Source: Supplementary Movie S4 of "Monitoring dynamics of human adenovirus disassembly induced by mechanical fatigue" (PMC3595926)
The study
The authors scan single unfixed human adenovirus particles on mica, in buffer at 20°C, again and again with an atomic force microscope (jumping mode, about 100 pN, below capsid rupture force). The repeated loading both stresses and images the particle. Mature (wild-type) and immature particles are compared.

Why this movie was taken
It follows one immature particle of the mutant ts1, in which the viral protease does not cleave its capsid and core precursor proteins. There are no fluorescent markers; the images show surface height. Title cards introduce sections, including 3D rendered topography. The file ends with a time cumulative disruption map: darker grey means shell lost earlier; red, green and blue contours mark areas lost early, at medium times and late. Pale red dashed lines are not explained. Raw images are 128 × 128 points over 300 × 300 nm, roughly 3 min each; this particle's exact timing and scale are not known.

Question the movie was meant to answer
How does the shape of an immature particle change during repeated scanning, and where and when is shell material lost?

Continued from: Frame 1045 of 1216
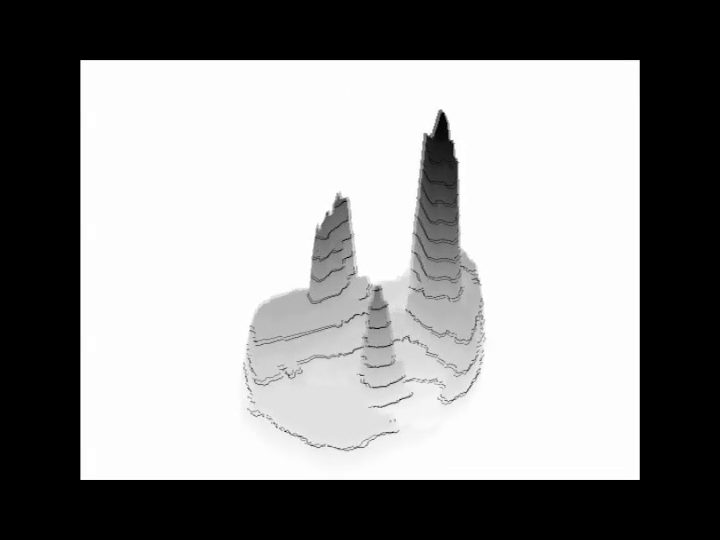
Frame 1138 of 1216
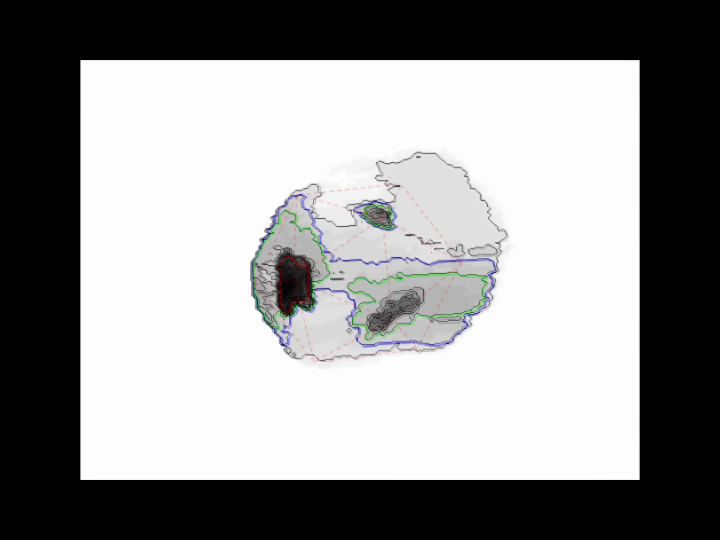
The immature capsid loses nothing new here: the map only rotates back to a top view and gains its contours, which summarise how fatigue spread. Early loss is confined to the first vertex. By the medium contour, gaps cover all three vertices of the upward facet, broad around the first two. The late contour joins those two across the central facet but still hugs the third, so hexons around that younger gap held on longer, probably because they had fewer weakened neighbours. Two flanks follow last.

The three vertices therefore did not fail as equals, and a pale patch of shell beside the third, toward the outer rim, seems to have escaped recorded loss.

The core of the second gap runs obliquely to the scan lines, roughly along a fitted facet edge. It may therefore reflect hexons lost along that edge, whereas the wider loss around it follows scan direction and is less trustworthy.

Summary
Human adenovirus encloses its DNA core in a shell of hexon facets with a penton at each of 12 vertices. In the ts1 mutant, shell and core precursors stay uncut. Here the tip loads one such particle repeatedly until it fails by fatigue.

The capsid shows no obvious hole at 0 min. The authors mark penton releases at 8, 31 and 39 min, and the losses match three vertices of an icosahedron fitted with one facet upward. The first gap outgrows a single penton by 14 min, so neighbouring hexons probably left too, yet the surrounding shell holds. A void is marked at a lower flank at 56 min, the plateau is broken by 59 min, and cracking between two remaining peaks is marked at 67 min. Remnants with free edges then erode, and by 87 to 92 min losses cover most of the exposed face.

Hexons probably depend on their neighbours, so damage stays local until few contacts remain. A substantial mound persists at 92 min, consistent with a cohesive core.

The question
The movie answers partly. The particle changes from a tall, smooth-topped mound to a pitted plateau (frame 439), then to separate peaks (frame 586) and a low, streaked remnant (frames 238, 640). The map places early loss at one vertex, intermediate loss at all three vertices of the upward facet, and late loss across that facet from about 80 min, with two flanks last (frames 904, 1045, 1138).

Where and when are therefore fairly clear for the upper face, to within several minutes, since the map registers the second and third vertices later than the scans mark them. Tip broadening and dragging blur the flanks, and the mica-facing half is hidden. Scans and map carry equally long bars but show the vertices at different spacings; the map's spacing fits a real capsid, so sizes from the scans are unreliable. Depth and protein identity are unresolved. One particle cannot show what is typical of ts1, or how it differs from mature virus.

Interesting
1. The shell tolerates an open vertex for about 50 minutes before breaking widely. Uncleaved precursors or the core may brace the hexons, but the pattern need not be special to ts1: mature Ad5 also keeps its volume while visible pentons leave one by one, then loses it abruptly [PMC10081844]. The delay is clear; the cause is a guess. Matched wild-type and ts1 particles could be compared across forces and scan rates, with unscanned waiting controls.

2. The three vertices fail unequally: the third gap stays near penton size while the first two spread, and the second elongates roughly along fitted facet edges. Cracks may follow weaker contacts between facets, but tilt or uneven loading could explain this. Confidence is moderate for the pattern and low for the mechanism. Rotating the scan direction and aligning many particles by their fitted icosahedra would test it.

3. A broad mound survives loss of most of the upper shell, while low deposits spread around it. It may be a compact core bound to remaining capsid; in other work, mechanically disrupted immature particles leave taller debris than mature ones [PMC10081844]. Persistence is certain; composition here is uncertain. Combined force and fluorescence imaging with a DNA dye, followed by DNase, would show whether DNA is exposed or retained.

